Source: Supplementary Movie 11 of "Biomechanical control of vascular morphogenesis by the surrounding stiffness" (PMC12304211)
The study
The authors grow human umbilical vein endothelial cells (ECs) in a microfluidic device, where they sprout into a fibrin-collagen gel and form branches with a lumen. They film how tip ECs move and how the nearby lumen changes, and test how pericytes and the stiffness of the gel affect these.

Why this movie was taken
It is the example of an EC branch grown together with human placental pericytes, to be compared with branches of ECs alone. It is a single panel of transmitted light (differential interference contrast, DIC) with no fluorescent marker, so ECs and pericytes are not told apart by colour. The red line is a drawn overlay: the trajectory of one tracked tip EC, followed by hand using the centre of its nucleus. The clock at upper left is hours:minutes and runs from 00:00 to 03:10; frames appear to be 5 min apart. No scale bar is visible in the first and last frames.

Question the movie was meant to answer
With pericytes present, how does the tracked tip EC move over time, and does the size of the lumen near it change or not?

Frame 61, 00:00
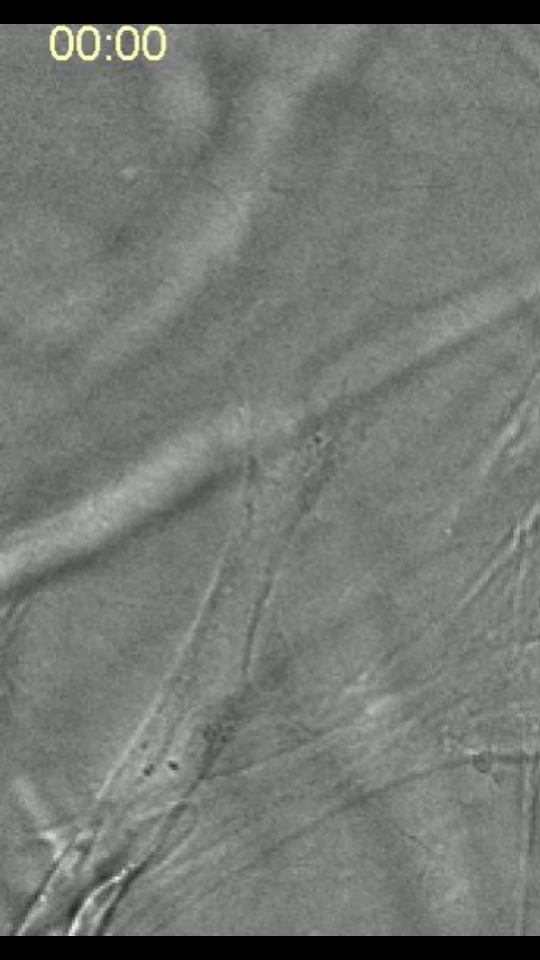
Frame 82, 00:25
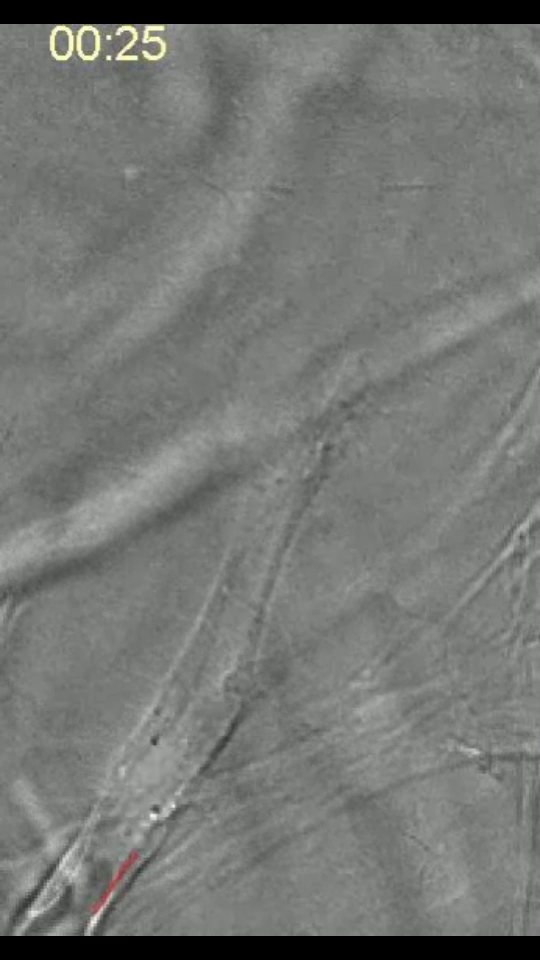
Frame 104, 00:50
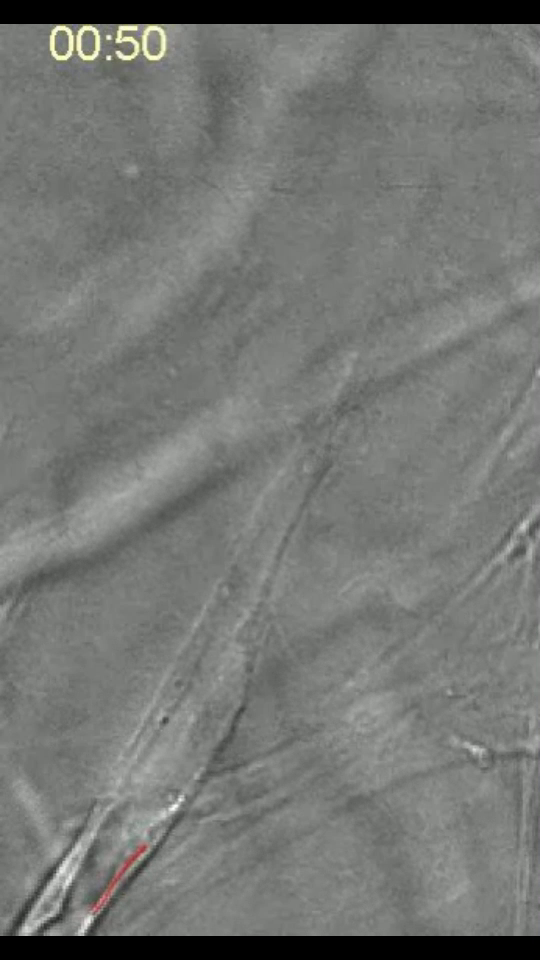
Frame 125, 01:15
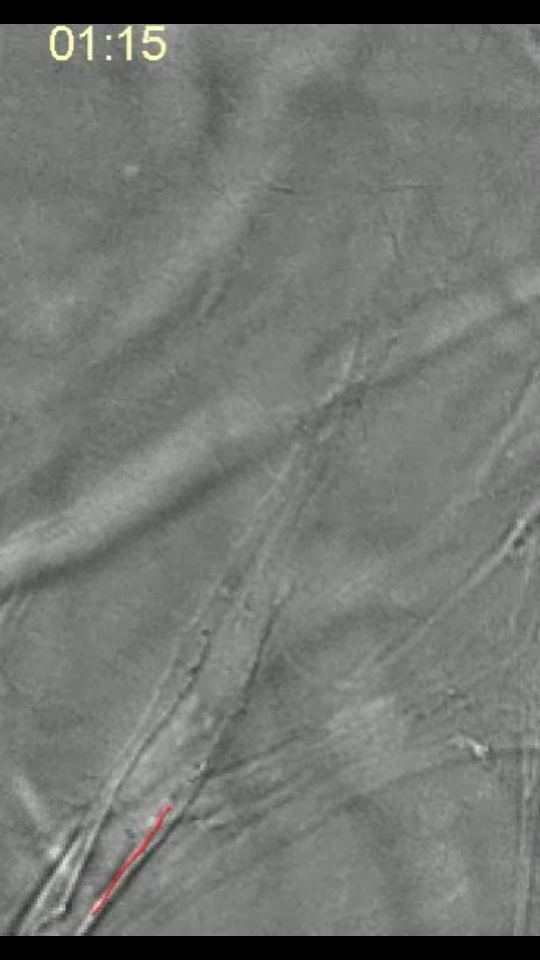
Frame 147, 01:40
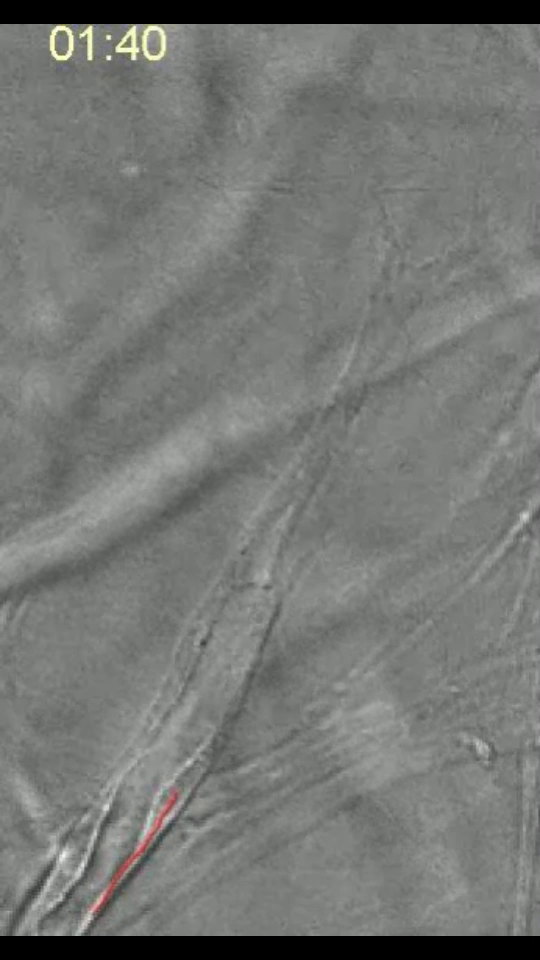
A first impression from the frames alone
A rounded lobe forms at a ruffled edge, travels along one wall and leaves the branch wider, partly while the tracked nucleus is paused. Seen: a ruffled edge at about 00:25 becomes a smooth rounded lobe by 00:45, moves frontward, stops by about 01:20, and the outer walls stay farther apart behind it. Much of this occurs during the nucleus's first pause, but the nucleus also runs from 00:50 to 01:05 while the swelling still moves, so the two are not strictly exclusive. Inference: a bleb-like lobe that smooths and leaves a widened space could be pressure-driven lumen expansion. Established: in zebrafish vessels, lumens extend by inverse blebbing of the apical membrane under blood pressure. The alternative is a thick cell body crawling along the wall. It is one-sided, which uniform inflation would not predict.

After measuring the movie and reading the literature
A thick front creeps along one sprout wall
In one growing vessel sprout, a thick front creeps forward along one wall for more than an hour and leaves the sprout a few micrometres wider; the images cannot say whether it is the front of a crawling cell or the cavity extending, but it does not look like a sudden blister blown out by pressure.

A growing endothelial sprout contains cells that crawl within its wall while a lumen opens behind them. In unlabelled transmitted light both can look like a travelling bulge. The test that would separate them, a lumen dye with a membrane or nuclear label, cannot be run on this movie, so what the front is made of stays open.

What is seen is one event in one branch. A front moves along the right wall from the first frame, covering about 160 pixels in 100 min, far beyond the 2 pixels of drift. It creeps at about 0.33 um/min and slows after 65 min. At 3 of 6 sampled positions the right wall steps out by 1.6 to 3.2 um as it passes, while the left wall moves 0.3 to 0.6 um; a fourth position shows no one-sided step and two failed. The first reader's account needs changing: the front does not arise at 00:25 but only turns from granular to smooth, and it does not stop sharply.

The link with the nuclear pause is weak. The front does advance during the pause from 30 to 50 min, but little in the next, and step speeds of front and nucleus correlate positively. I had also argued that the front keeps a constant distance ahead of the nucleus; shuffled steps do as well in 61% of runs, so I withdraw that.

I still lean to the thick front of a cell, at about 0.5: it starts granular, its widening is mostly one-sided, and its pace is within the authors' cell speeds. By eye, a bulge holding the marked nucleus moves along the wall in 1 of 5 other movies, Movie 7. Lumen extension is close behind, at about 0.38. The authors trace such extension over three hours (Supplementary Fig. 2a), so pace does not decide; texture does not either; and the region later joins a pale, sharp-sided corridor. A pressure-driven inverse bleb is disfavoured by the long creep without visible retraction, compared with published descriptions, though 5-min sampling could hide fast cycles.

The source paper shows the branch in Fig. 5c without describing the event. Supplementary Fig. 10 plots nuclear travel only, for 20 cells. The lumen trace stops 25 um from the nucleus, short of this front. The event therefore neither contradicts nor tests the paper's conclusion. What is left as new is one example of a front and small width step outside the measured window: of modest interest.

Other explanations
1. Proximal-to-distal lumen extension, alone or behind a cell front (about 0.38). For: by 125-155 min the region is part of one pale, sharp-sided corridor ending near s=300; the paper traces such extension over 180 min (Supplementary Fig. 2a). Against: granular start and mostly one-sided widening. Texture neutral: SD behind the front 4.2-6.5, left wall 4.3-9.3, gel 2.0-3.6.

2. Pressure-driven inverse bleb, the first reader's suggestion (about 0.05). For: convex outline at 45 min. Against: over an hour of slow creep with no retraction seen, while inverse blebs are described as spherical, highly dynamic and retracted by actomyosin. Pressure was not changed in this movie and 5-min sampling would miss fast cycles: disfavoured, not excluded.

3. Pericyte or other cell on the outer surface (about 0.06): unmarked, untestable.

4. Focus, drift or overlay artefact (about 0.01): drift at most 2 px against about 160 px of travel.

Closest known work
Nearest, opened: PMC12304211 (source). Same device and movie; describes lumen extending toward the tip and ECs moving steadily forward. Left as new: only that, in this one branch, a front passes along one wall about 40 um ahead of the nucleus with a 1.6-3.2 um outward step, outside the measured window.
PMC6594931 (opened by passages): ECs advance individually and overtake each other in mouse aortic sprouts; nuclei only, branches without lumen, no width.
PMC7603353 (opened by passages): inverse blebs and lumen expansion under blood pressure in zebrafish; differs in dynamics and system. Its reference 9 (Gebala 2016) was not opened.
PMC9944300 (abstract only): model of inverse bleb growth in giant vacuoles.
PMC9098626 (abstract only): intraluminal pressure inhibits elongation of injured vessels.

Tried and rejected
Constant front-to-nucleus gap as evidence for one cell: came out against, claim withdrawn. Front running mainly during nuclear pauses: not supported; step speeds correlate positively, r=0.45, 19 autocorrelated steps. Speed as a test of cell versus lumen: does not discriminate. Texture as the same test: uninformative. Width step: clear at 3 of 6 positions, absent or failed at 3. Automatic tracking of a second front: locked on to a static band, discarded. Measuring the Movie 7 bulge: invalid, because the red line itself is dark in the green channel and drives the detected edge, so that comparison is by eye. Inner/outer wall choice unreliable after about 130 min at low s. Drift or repeated frames as the cause: rejected.

